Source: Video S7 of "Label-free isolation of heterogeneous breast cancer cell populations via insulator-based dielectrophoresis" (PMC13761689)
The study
The authors push suspended cells through a PDMS channel, focus them into a narrow central stream with sheath flow, and pass them through a constriction lined with triangular insulating structures. An AC electric field (EF) can be applied across it. They ask how different cell types move with the field on or off.

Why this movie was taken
It is one of the "spike-in" recordings, in which two human breast cancer cell lines are mixed with blood mononuclear cells (PBMCs) from healthy donors, about 1:1 cancer cells to PBMCs. It shows the outlet region, downstream of the constriction, with the field on (stated operating condition 8 kHz, 210 V RMS). Green: MDA-MB-231 cells (LifeAct-GFP). Red: MCF-7 cells (mCherry). Blue: PBMCs (Calcein Blue). The three colours were acquired one after another, not simultaneously. Flow is stated as left to right. Printed labels mark the waste outlet (upper right) and a CTC (circulating tumour cell) outlet (bottom). 50 frames, nominally about 2.6 s apart; no clock is printed. Scale bar 100 µm.

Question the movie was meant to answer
With the field on, which outlet does each cell type head towards?

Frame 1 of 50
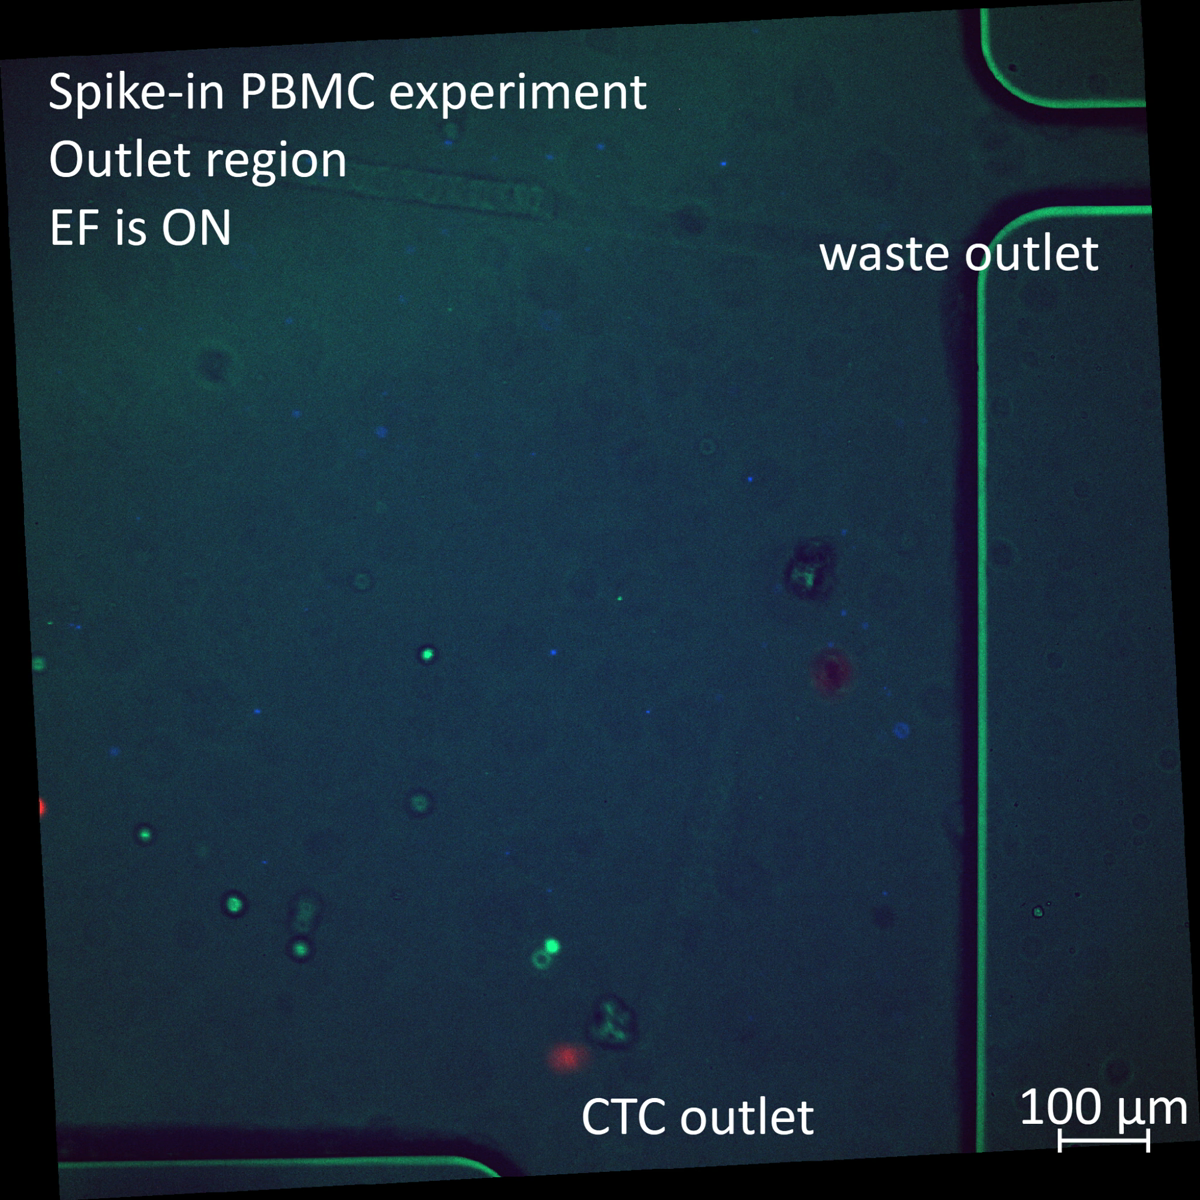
Three human cell types are being carried in suspension from a dielectrophoretic constriction to a fork between the waste and CTC outlets. MDA-MB-231 cells are mesenchymal-like and carry LifeAct-GFP on F-actin; MCF-7 cells are epithelial, keep E-cadherin adhesion and express mCherry; the PBMCs, mainly lymphocytes and monocytes, hold Calcein Blue if alive. Rounded and detached, they drift with the fluid rather than crawl. In the field upstream, each cell polarises according to its size and to the capacitance of its membrane, which at kilohertz frequencies still largely insulates the cytoplasm. Cancer cells are generally larger, with more folded membranes, so they should feel a different force from PBMCs; the movie tests whether that sets their exit.

At this moment the cells are already spread across the outlet chamber. Compact GFP-bright cells, some paired, lie mostly on the CTC side, while small Calcein Blue points are scattered more widely, including toward the waste side; the tiniest may be debris. Two mCherry signals lie near irregular clumps about 50 µm across, possibly MCF-7 aggregates displaced between sequential exposures. Walls also shine in the GFP channel, so faint rings need not be MDA-MB-231 cells. One frame gives position, not direction, so sorting remains unproven.

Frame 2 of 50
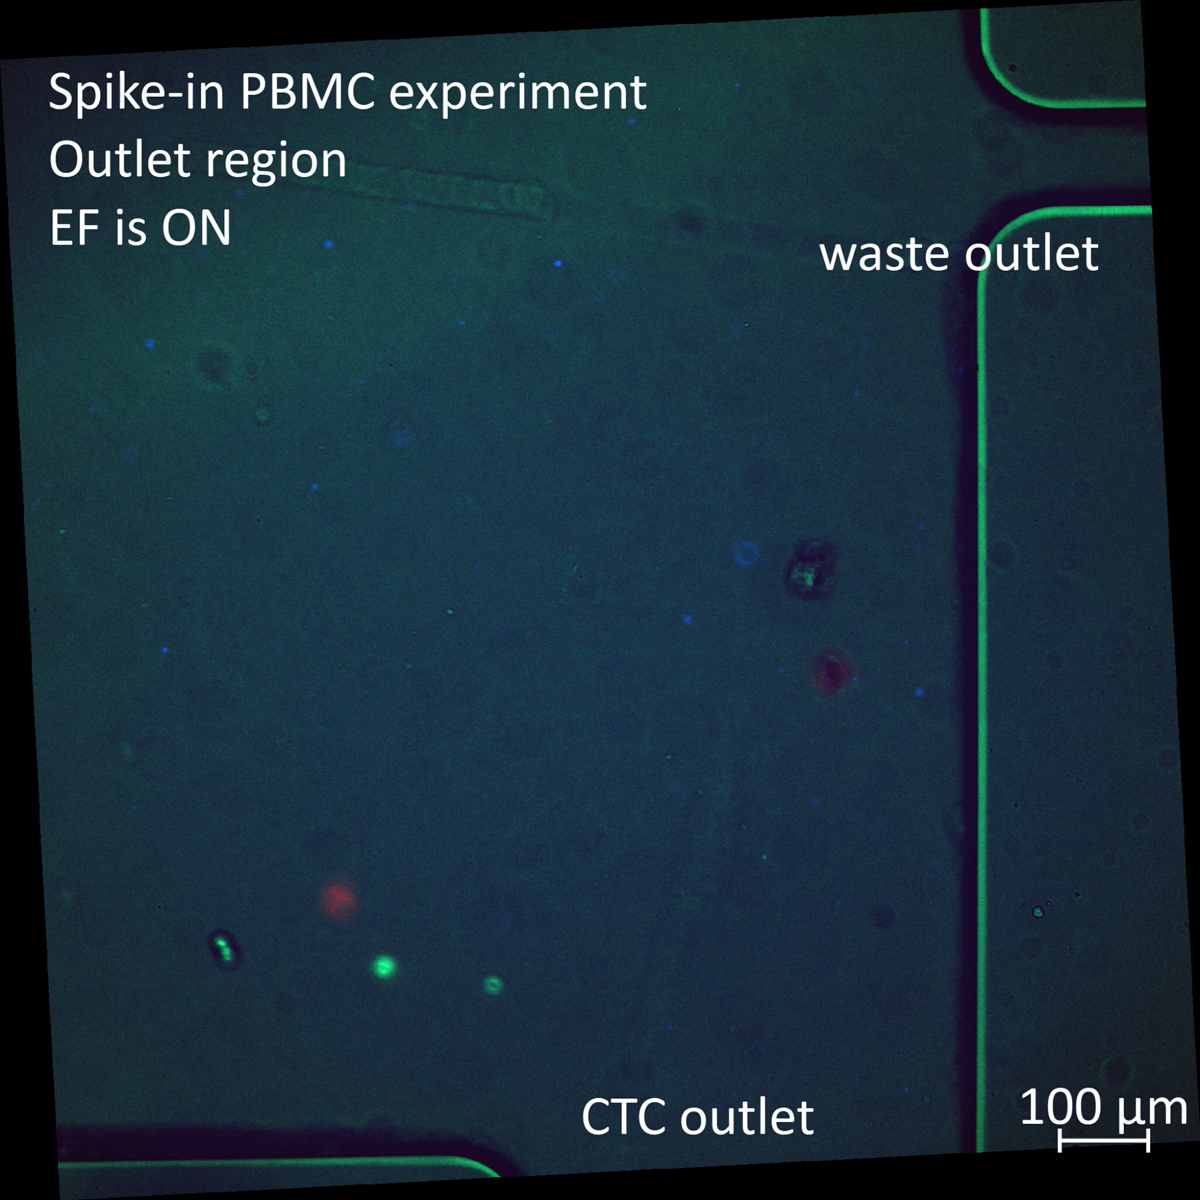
Flow is carrying the suspended cells through the outlet chamber quickly enough to replace nearly all of them in one interval. The GFP-bright cells seen earlier cannot be matched with confidence, so individual paths and exits remain unknown. The present LifeAct-GFP cells, two compact singles and probably a doublet, again lie on the CTC side, now with a diffuse mCherry signal beside them, probably an out-of-focus MCF-7 cell or small cluster. Calcein Blue points remain spread from the waste side to mid-chamber, with a few near the outlet wall. This fits larger cancer cells having been deflected upstream onto different streamlines from PBMCs, but only a field-off comparison could credit the field.

Correction: the clump and mCherry signal near the outlet wall have both held their positions, so motion between exposures does not explain their separation. They are probably two objects stuck to the device, and should not be counted as sorted cells. The lower clump has gone, so it was mobile.

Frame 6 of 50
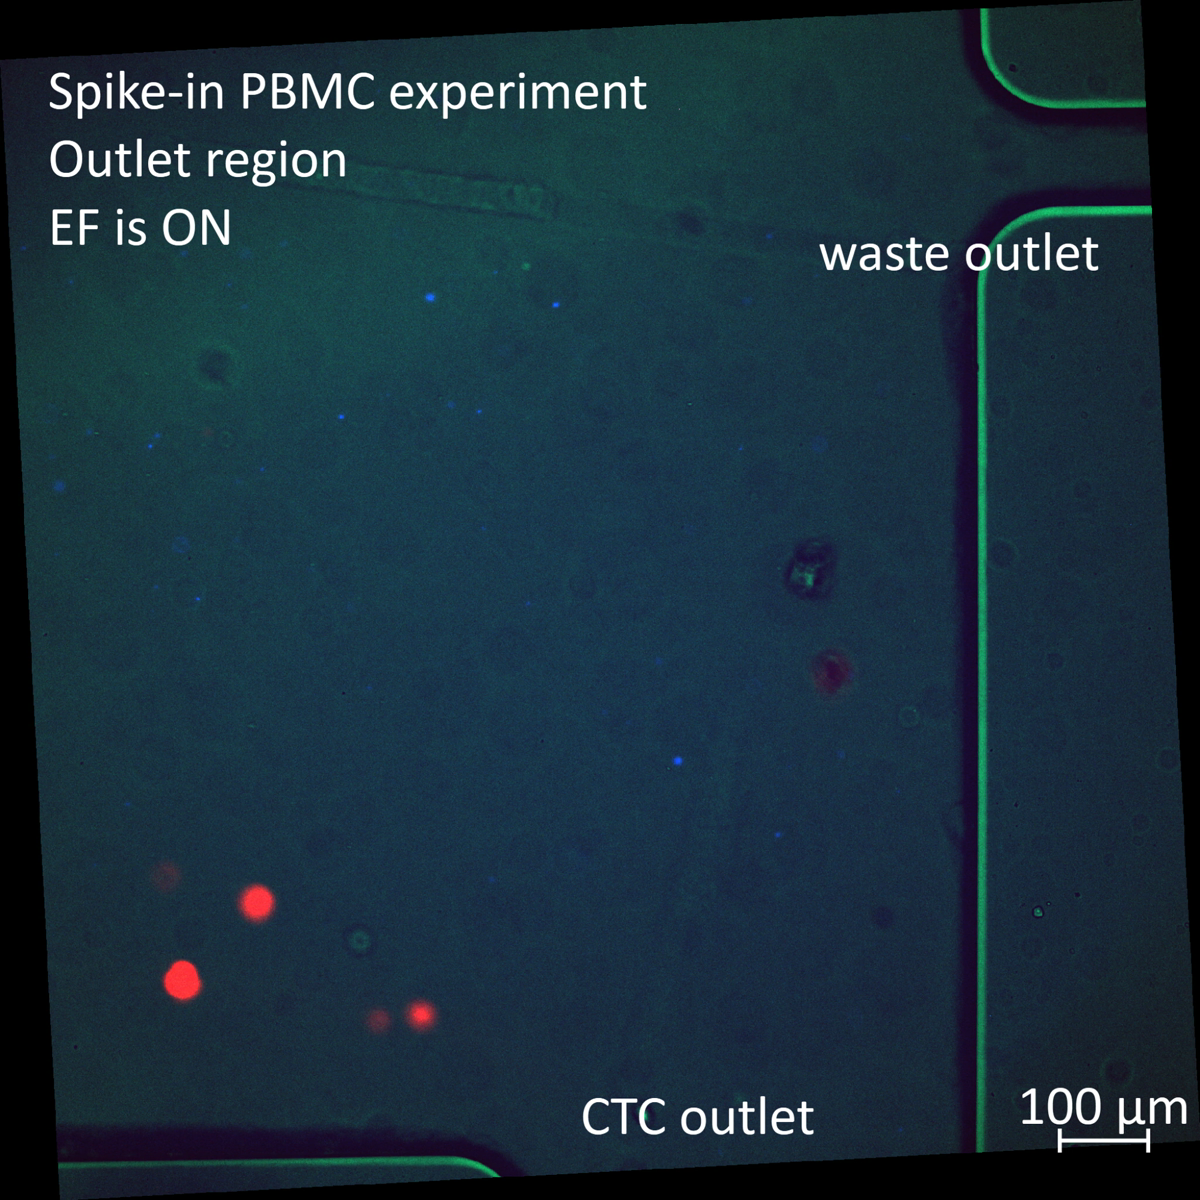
Cancer cells are reaching the fork at irregular intervals rather than in a steady stream. A multicellular clump appeared close to the stuck objects, about a quarter of a millimetre short of the outlet wall, and was gone one frame later; the chamber then held almost no clear cancer cells before a short chain and several singles arrived on the CTC side. Now at least four mCherry-bearing MCF-7 cells occupy that same side, one lobed enough to be an adhering pair. Random spacing in the suspension is enough to cause this, although cells may also be briefly held and released at the constriction, which is out of view. Their unequal mCherry probably combines variable expression with depth in the channel.

MCF-7 cells thus appear to share the band used earlier by MDA-MB-231, while the brightest Calcein Blue points, probably PBMCs, lie mainly toward waste. Separation looks incomplete: one Calcein Blue point sits well toward the CTC side, and a faint, soft mCherry signal about 20 µm wide, possibly an out-of-focus MCF-7 cell, appeared briefly near the waste outlet. No cell's exit has been followed.

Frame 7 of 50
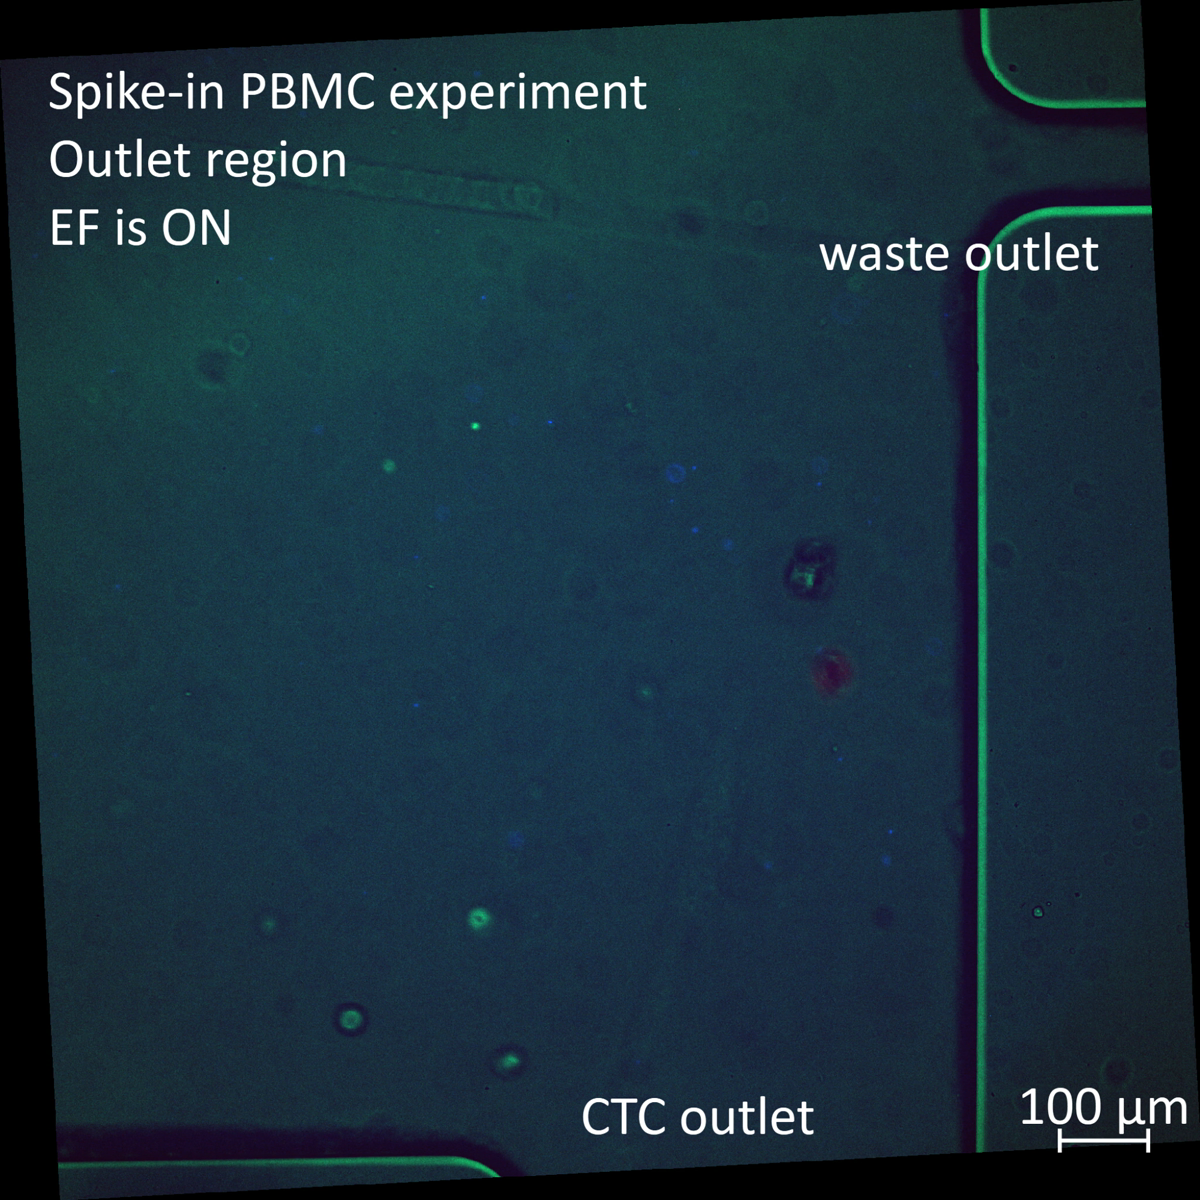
Flow has swept out the whole MCF-7 batch and brought in compact GFP-positive cells along the same CTC-side band, probably MDA-MB-231. No mobile mCherry remains, while the signal stuck near the outlet wall persists, so the reporter is still being detected and the MCF-7 cells really have left. Three compact cells, roughly 10–20 µm across, now sit on the CTC side, approaching that outlet. Their ring-like signal could be cortical F-actin bound by LifeAct, but the dark-haloed ones could partly owe it to refraction. The two cancer lines using one band in turn suggests that they were displaced similarly upstream despite their epithelial and mesenchymal differences.

Separation still looks imperfect: two smaller GFP signals lie nearer the waste side, the brighter probably too small to be a whole cancer cell. The waste-side bias of Calcein Blue is unchanged, with about seven in ten points in the waste-side half as in the previous frame, while a few faint points reach the CTC half, though some may be debris. The exits themselves were not captured.

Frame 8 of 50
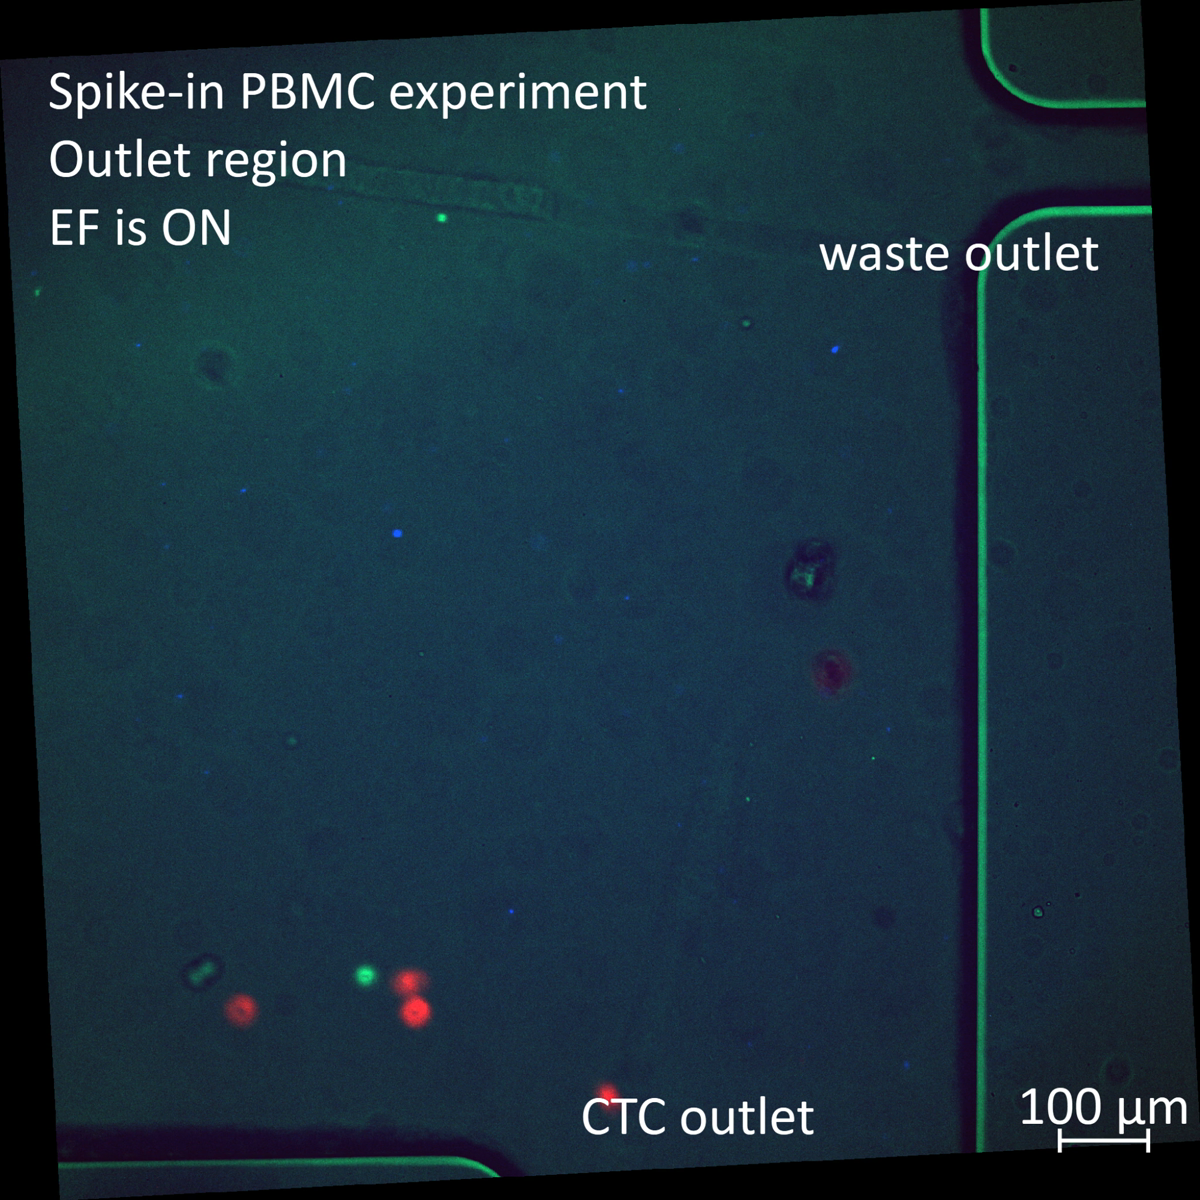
Flow has delivered another cancer-cell batch, this time with both lines together in the CTC-side band. Four mCherry-positive MCF-7 cells now lie there beside one compact GFP-bright MDA-MB-231 cell, and the MCF-7 cell furthest along sits at the mouth of the CTC outlet, the best hint yet of an exit, though no path was followed. This strengthens the idea that both lines were displaced alike upstream. Two of the MCF-7 cells appear to touch, perhaps held by residual E-cadherin junctions, though overlap in depth could look the same. Far from them, one small, bright GFP signal about 10 µm wide lies in line with the waste outlet; it is either a cell fragment or a small MDA-MB-231 cell that escaped displacement.

The two brightest Calcein Blue points, small enough for PBMCs, lie mid-chamber and toward waste, continuing the bias of the last two frames; a few points still lie on the CTC side.

Correction: the MCF-7 cells cast no dark halo where their mCherry shines, so they must move appreciably between exposures. Some haloed cells, perhaps including the doublet here, may be MCF-7 cells caught in the GFP exposure, so the dark-haloed cells in frame 7 are not securely MDA-MB-231.

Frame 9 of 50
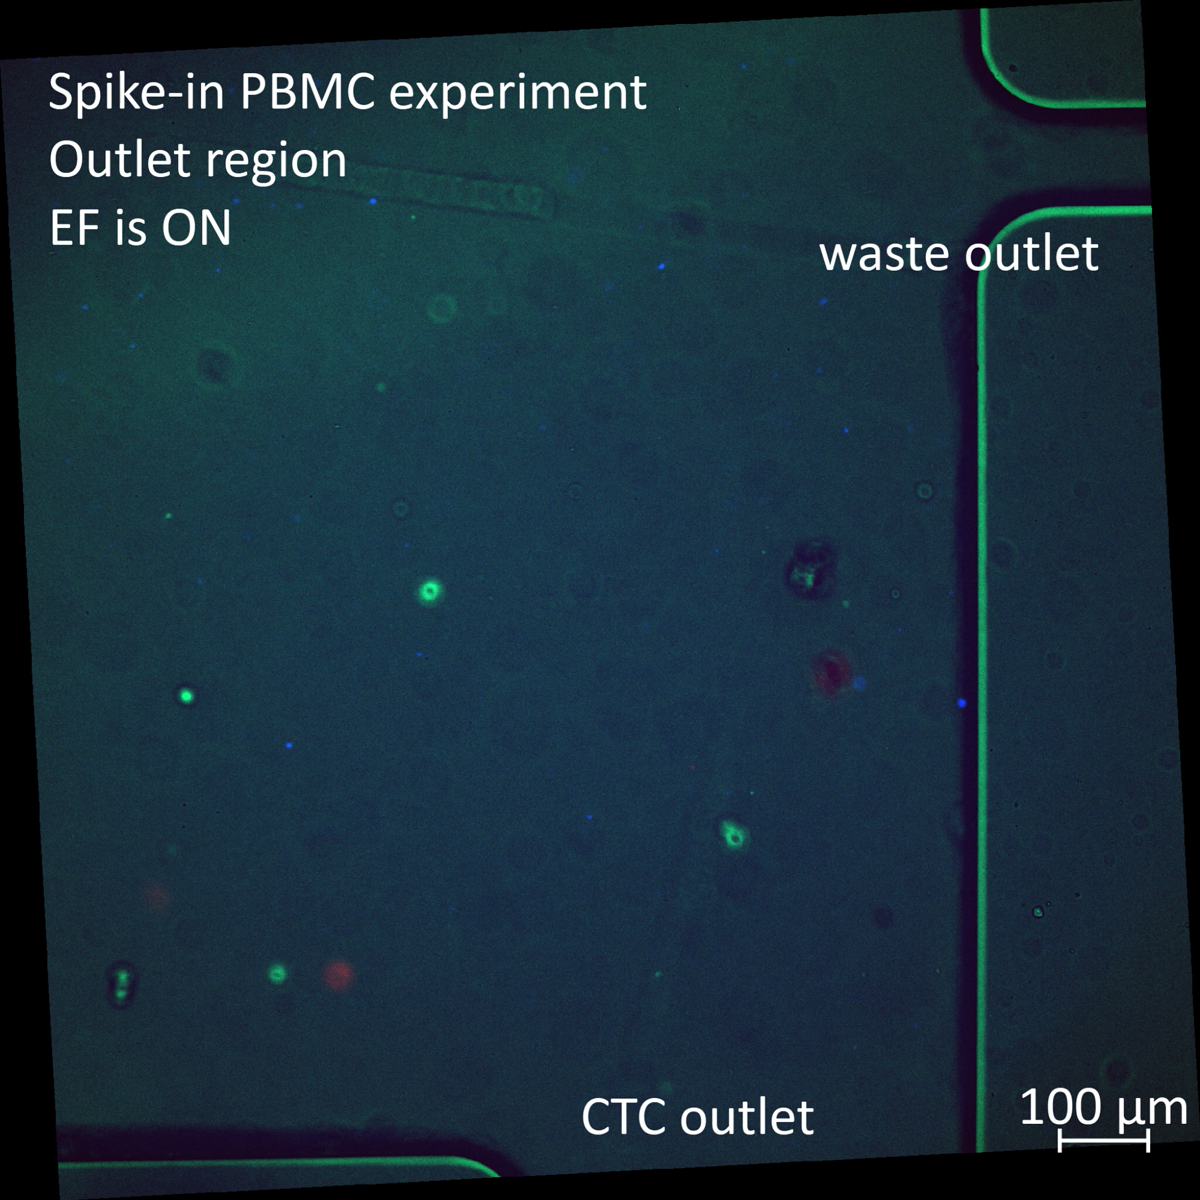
Flow has replaced the previous batch with a mixture dominated by probable MDA-MB-231 cells, which now occupy more streamlines than the CTC-side band. One bright, ring-like LifeAct-GFP cell of cancer-cell size lies mid-chamber, with a smaller GFP cell upstream of it that entered about 0.3 mm to the waste side of the doublet and single on the CTC side. A two-lobed cell lies further along. Variation in cell size and membrane folding could give cells such unequal upstream displacement. Poor sheath focusing is a less likely cause, because in the companion field-off recording cancer cells enter this chamber in a band only about 80 µm wide. The two mobile mCherry signals, dim and blurred so probably out-of-focus MCF-7 cells, remain on the CTC side.

Several Calcein Blue points lie toward waste, one stretched along that direction as if moving during its exposure, but others sit on the CTC side or at the wall between exits, so PBMC separation is still unproven.

Correction: this wider spread weakens my claim that both cancer lines are displaced alike.

